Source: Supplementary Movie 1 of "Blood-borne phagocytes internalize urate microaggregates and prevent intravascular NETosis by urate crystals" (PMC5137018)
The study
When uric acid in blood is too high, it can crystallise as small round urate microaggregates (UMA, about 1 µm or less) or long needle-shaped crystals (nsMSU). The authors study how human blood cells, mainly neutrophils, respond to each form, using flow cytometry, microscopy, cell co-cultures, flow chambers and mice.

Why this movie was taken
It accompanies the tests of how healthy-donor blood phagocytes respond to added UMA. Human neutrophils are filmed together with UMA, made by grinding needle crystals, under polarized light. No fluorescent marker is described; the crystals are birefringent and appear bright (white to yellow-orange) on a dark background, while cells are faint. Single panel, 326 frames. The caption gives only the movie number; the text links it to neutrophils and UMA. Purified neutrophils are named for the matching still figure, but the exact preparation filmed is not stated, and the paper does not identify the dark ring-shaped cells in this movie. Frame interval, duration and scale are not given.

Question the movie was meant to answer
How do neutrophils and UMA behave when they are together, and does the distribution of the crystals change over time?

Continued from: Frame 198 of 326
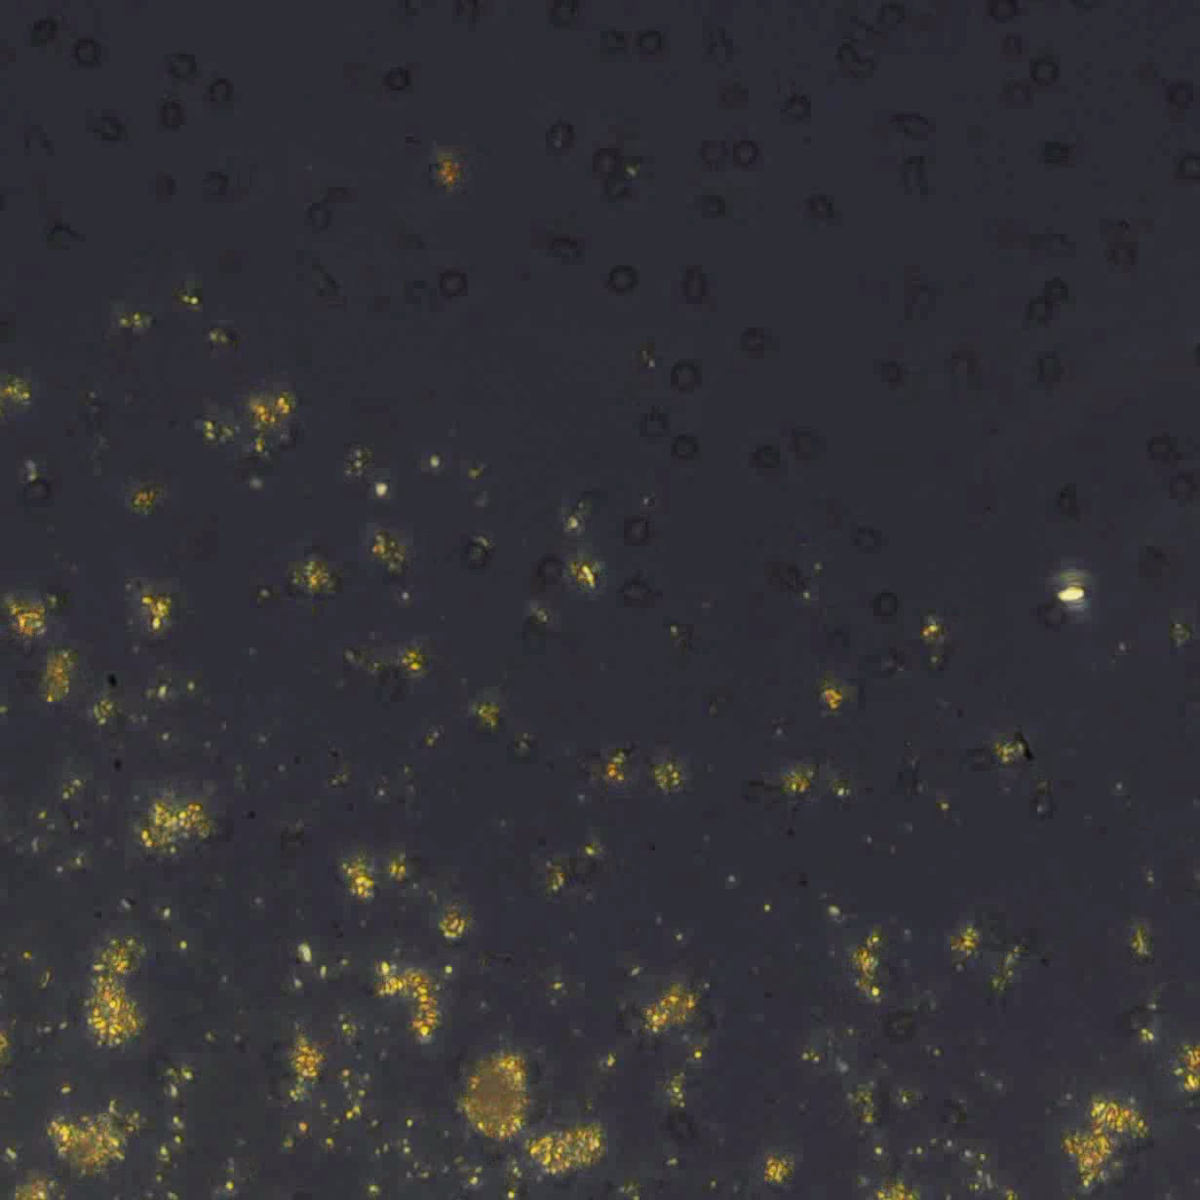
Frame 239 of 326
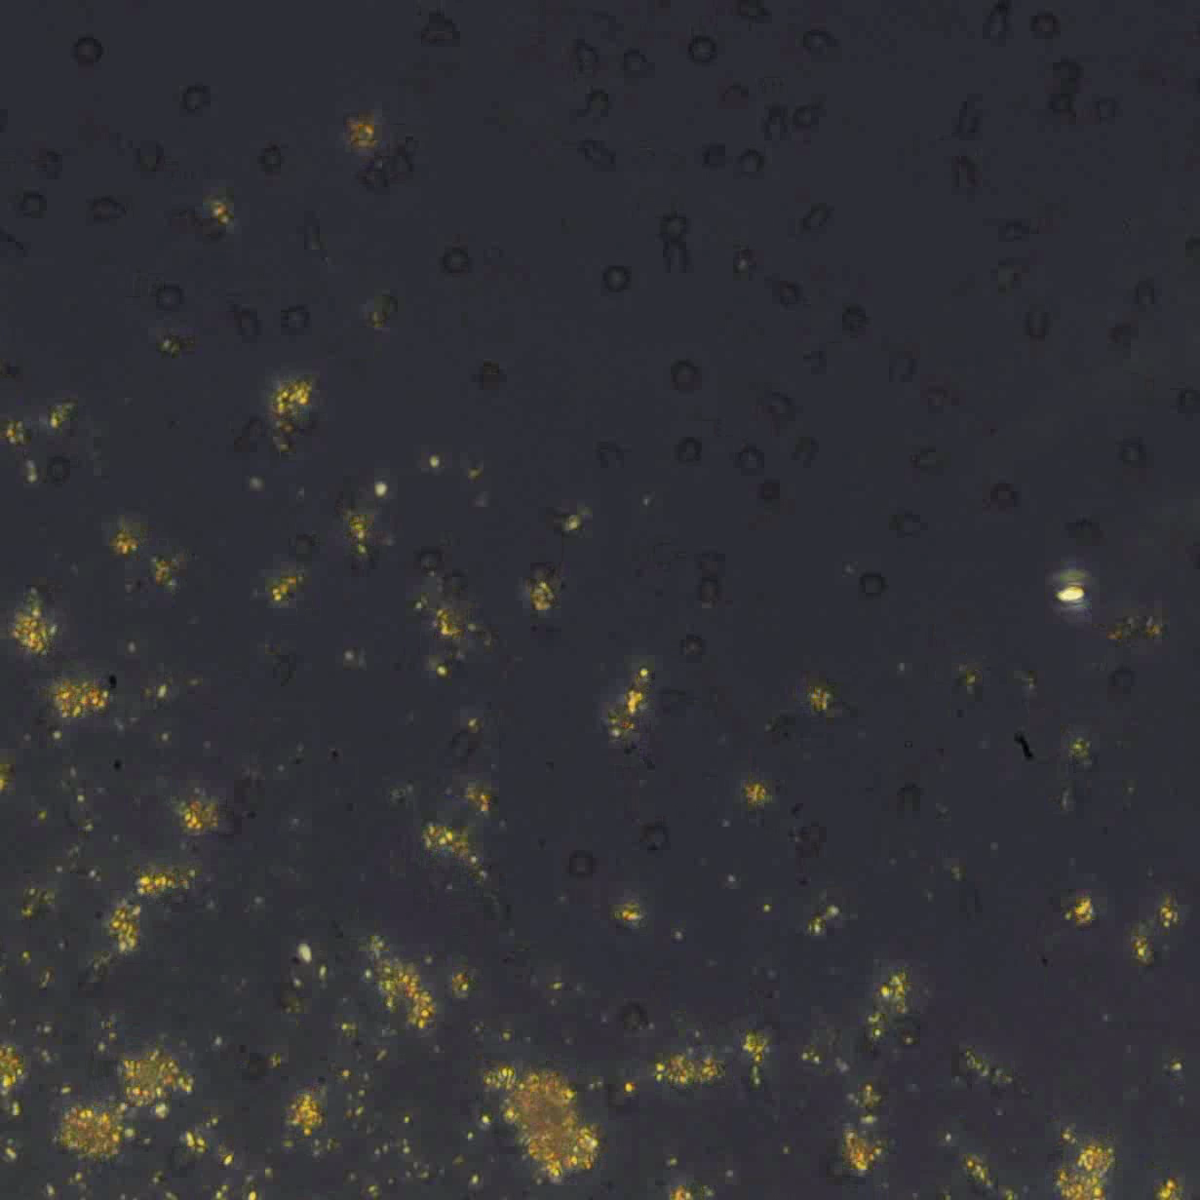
Phagocytes hidden under the urate probably keep enlarging the shared heap while trading loads around it. The heap meets the oblong cluster below it early and stays joined, ending as a broad slanted mass with sharp grains at both ends of its hazy core. Grain-to-grain sticking may help hold it.

Elsewhere partners change. A large cluster stretches and divides by mid-interval; a column beneath it then divides too, and its upper lobe moves up to meet the lower half of that cluster while its own lower lobe travels the opposite way. Such opposed traffic between fixed single grains fits separate crawling cells, not flow.

The isolated carrier waits, then advances nearly three ring-cell diameters, while the ring-like cells around it drift, on average, the opposite way. That is the clearest sign so far that passive drift does not move it. A small cluster from the margin also enters the open area, so carriage is spreading urate as well as gathering it. Nearby, faint grains overlap an oblong outline, possibly a loaded cell or chance overlap.

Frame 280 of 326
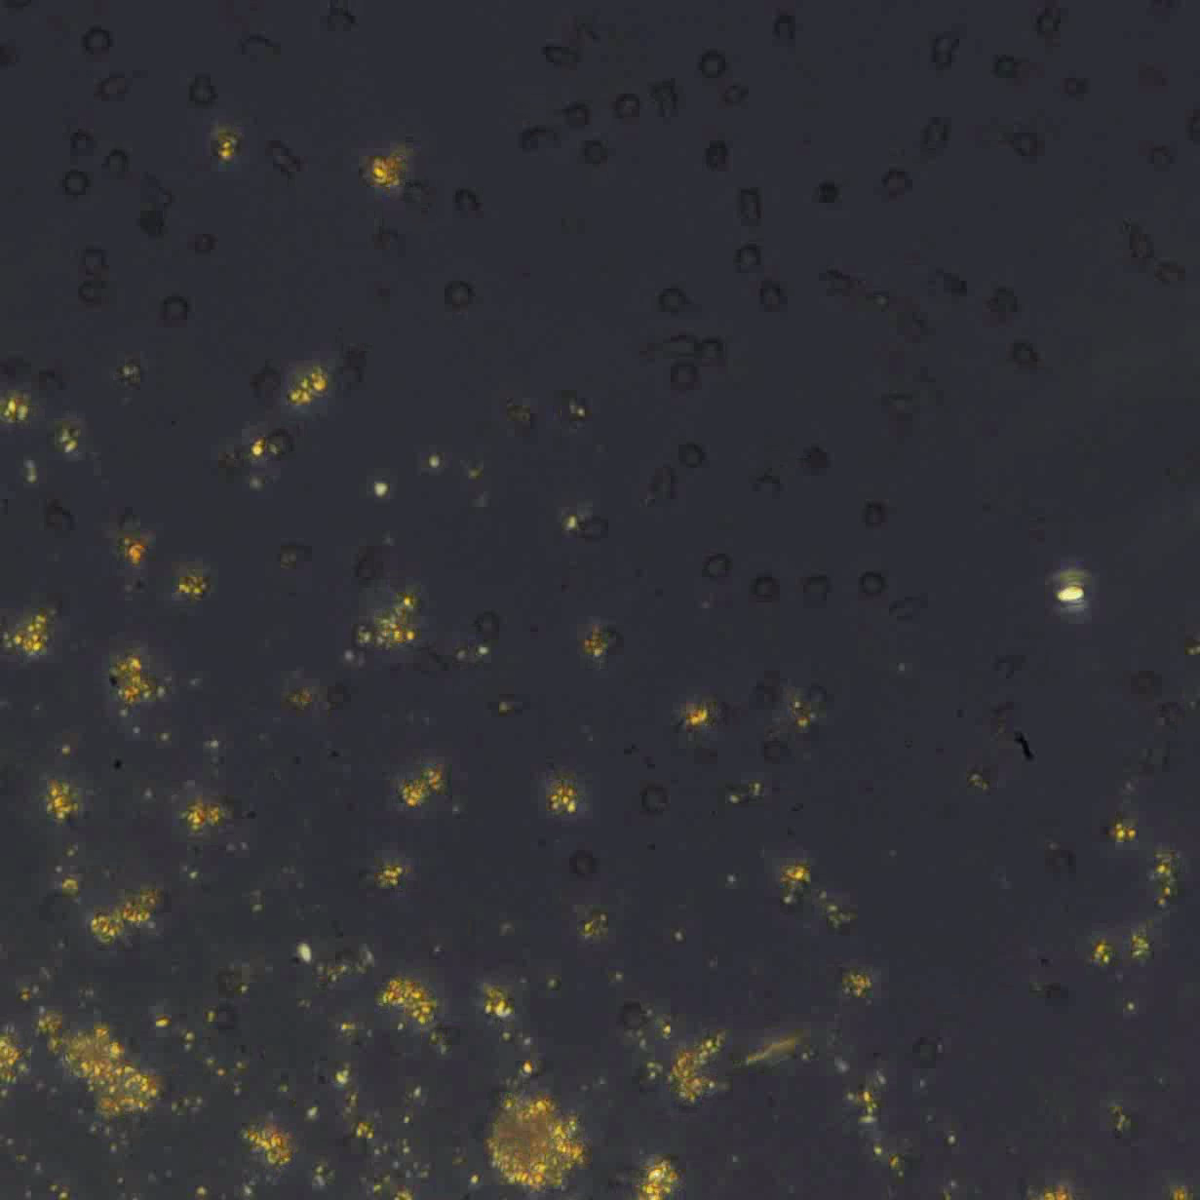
The phagocytes hidden under the urate are probably building a second large mass while rounding up the first. Two neighbouring clusters in the densest area close together and join by mid-interval, then swing as one unit until their band slants the opposite way. Several cells pulling unevenly could turn it, while grain sticking may help hold it. The older heap changes gradually from slanted to nearly round, its hazy core still rimmed by sharper grains.

A slender column near the centre soon divides: its upper chain moves off one way, while its lower lobe, now compact, travels steadily about three ring-cell diameters the other way, toward the denser field. The load farthest into the open area pushes out, then curves back on its path, while single bright grains stay fixed. Such steering argues strongly against shared flow.

At the end a birefringent streak lies in line with a chain of grains that a two-armed cluster has just stretched out, with a dark, cell-like outline at the chain's tip. The streak is therefore more likely a strand of grains being drawn out, or blurred by fast movement, than a new needle.

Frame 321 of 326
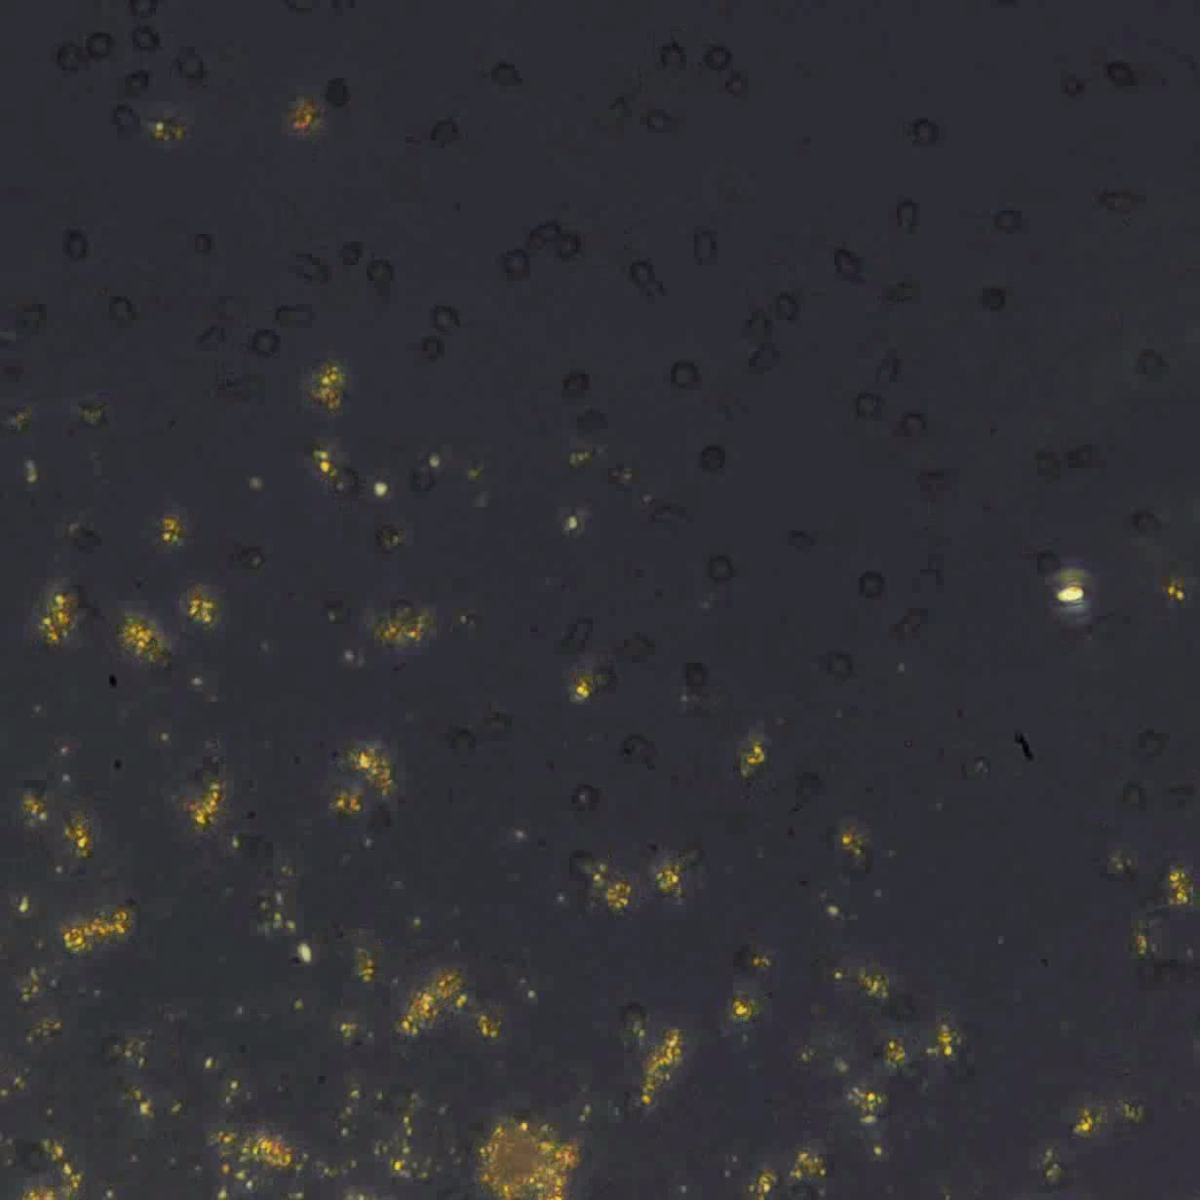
The phagocytes hidden in the second large mass are probably hauling it away as one load. The slanted band first flattens into a level row, then moves mostly beyond the margin by mid-interval. It briefly reappears, upright, before leaving again, so it has left view rather than dissolved. The older heap stays nearby with its hazy core but becomes less round.

The birefringent streak is gone by the next frame, just as grains appear against a neighbouring cluster beyond its far end. Part of the stretched load has probably snapped or been hauled across. Needles in this study's other movie instead stay in place and lengthen over many frames.

Smaller loads repeat the cycle of rounding and stretching. One arched cluster gathers into a compact ball, then lengthens into a slanted oblong. An elongated one also rounds up before parting into two unequal lobes, as if cells that had met under it separated again.

Two loads in the open area travel the same way, but one starts early and pauses, while the other waits until late. Ring-like cells around them drift, on average, the opposite way, so crawling explains these trips better than flow.

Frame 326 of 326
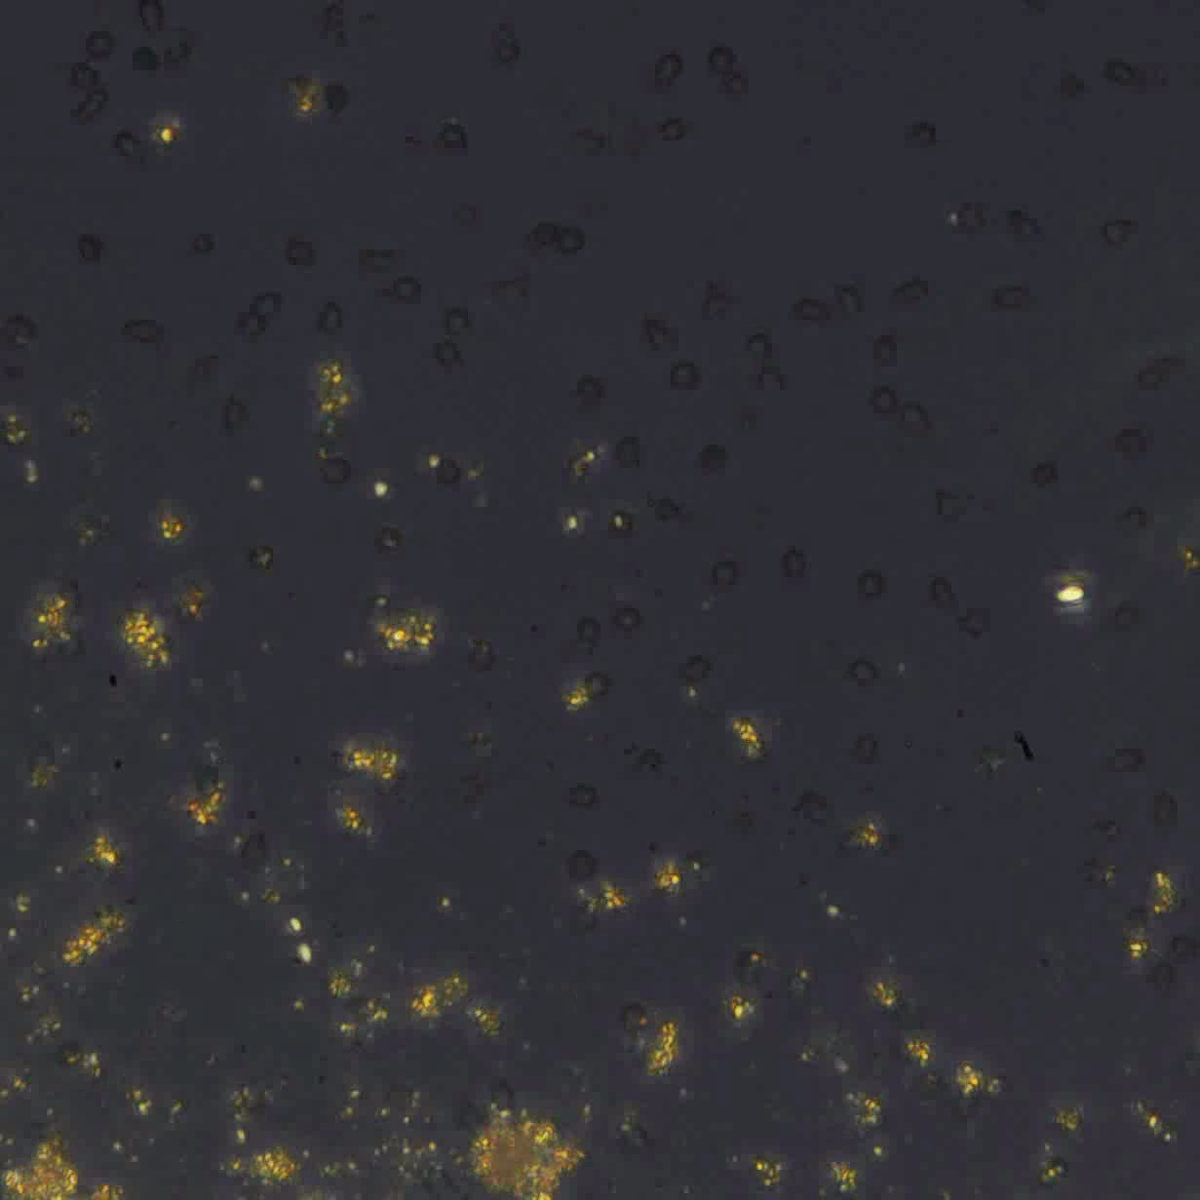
The phagocytes probably hidden in the urate keep both pooling and dividing it as the movie ends. At the edge of the view, beyond the loose grains beside the older heap, a large mass comes progressively into sight. It may be the second mass returning, now more rounded, which would make its departure temporary, but identity cannot be followed out of view. The older heap keeps its haze and becomes somewhat broader.

The two unequal lobes that had parted draw farther apart: the larger swings level while the smaller backs away. Nearby, an upright column compacts while moving by roughly one ring-cell diameter. Large bright grains stay fixed, so local pulling still fits better than flow.

Overall, a loose cover of grains and chains has broken up into separate clusters, many cell-sized and a few much larger, and nearly grain-free ground has grown from about 17% to 60% of the populated region. Visible urate has also fallen to about a third, although a fixed grain stays as bright; carriage out of view, stacking in thick heaps and loss of crystal are all possible. Active gathering by neutrophils is the likeliest cause of the clustering, with grain sticking helping, but uptake remains unproven here.

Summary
Phagocytes hidden beneath urate probably crawl, collect microaggregates inside or on themselves, and pool or exchange these loads. Frame interval is unknown, so times are frame numbers. At frame 1 the urate forms a loose cover of grains, chains and clumps. By frame 28 it draws into compact, roughly cell-sized clusters, and by frame 62 grain-free gaps separate many of them. By frame 43 an isolated cluster in the open area has set off; it pauses, turns back by frame 56, then moves in bursts, as a loaded neutrophil would. Between frames 43 and 88 shared masses split, turn and rejoin, probably pulled by several cells. Around frame 95 one mass heaps up with a hazy core; it persists, changing shape and partners, to the end. Longer trips, up to about six ring-cell diameters, occur between frames 157 and 280. A second large mass forms by frame 280 and leaves view before frame 321. Ring-like cells mostly remain unloaded, as bystander red cells would.

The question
The movie answers partly. Crystal distribution clearly changes: a loose cover breaks into compact clusters (frames 28 and 62), then into fewer, well-separated ones with a few large masses (frames 157 and 326). Nearly grain-free ground grows from about 17% to 60% of the populated region. The visible urate signal falls to about a third, of which only a small part comes with a lighting change at frame 157. Some urate is carried beyond the margin; stacking in heaps or loss of crystal could add to the fall. Neutrophil behaviour is inferred: independent, stop-and-go, opposed movements beside fixed grains (frames 52, 73, 198, 280) favour active gathering and carrying over flow. The isolated load also travels against the average drift of ring-like cells (frames 198–239 and 280–321). Grain sticking may contribute, and there is no cell-free control. The cells under the urate are neither resolved nor identified; in whole blood, monocytes and eosinophils also take up urate needles (PMC3432456). Internalisation cannot be told from surface binding.

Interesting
1. Large masses develop persistent hazy cores rimmed by sharper grains (frames 95–326). Several neutrophils may have aggregated around urate, perhaps with extracellular DNA, which urate needles can induce and which aggregates when neutrophils are dense (PMC6043642), or the mass may simply be thick. Confidence is moderate for a multicellular mass, low for DNA. Confocal stacks with membrane and DNA dyes, with and without DNase, would test this.

2. Loads split and change partners (frames 52, 144, 239), so gathering is reversible. A chain drawn out to frame 280 becomes a streak, and grains then appear at a neighbouring cluster one frame later, as if part of a load had been hauled or had snapped across. Neutrophils may hold much urate on their surfaces and pull it from one another, or loaded cells may meet and part. Splitting is clear; its cause is uncertain. Differently labelled neutrophils and surface-quenchable labelled urate would separate these.

3. A few grains, including several of the largest and brightest, stay put from frame 1 to frame 326. Of about 870 grains detected at frame 62, only about ten were found in place at every later check, and these include faint ones. Size may limit collection, or these grains may be stuck to the glass or be debris. Confidence in immobility is high, in size selection low. Size-sorted urate on non-adhesive surfaces, with and without cytochalasin, would test it.

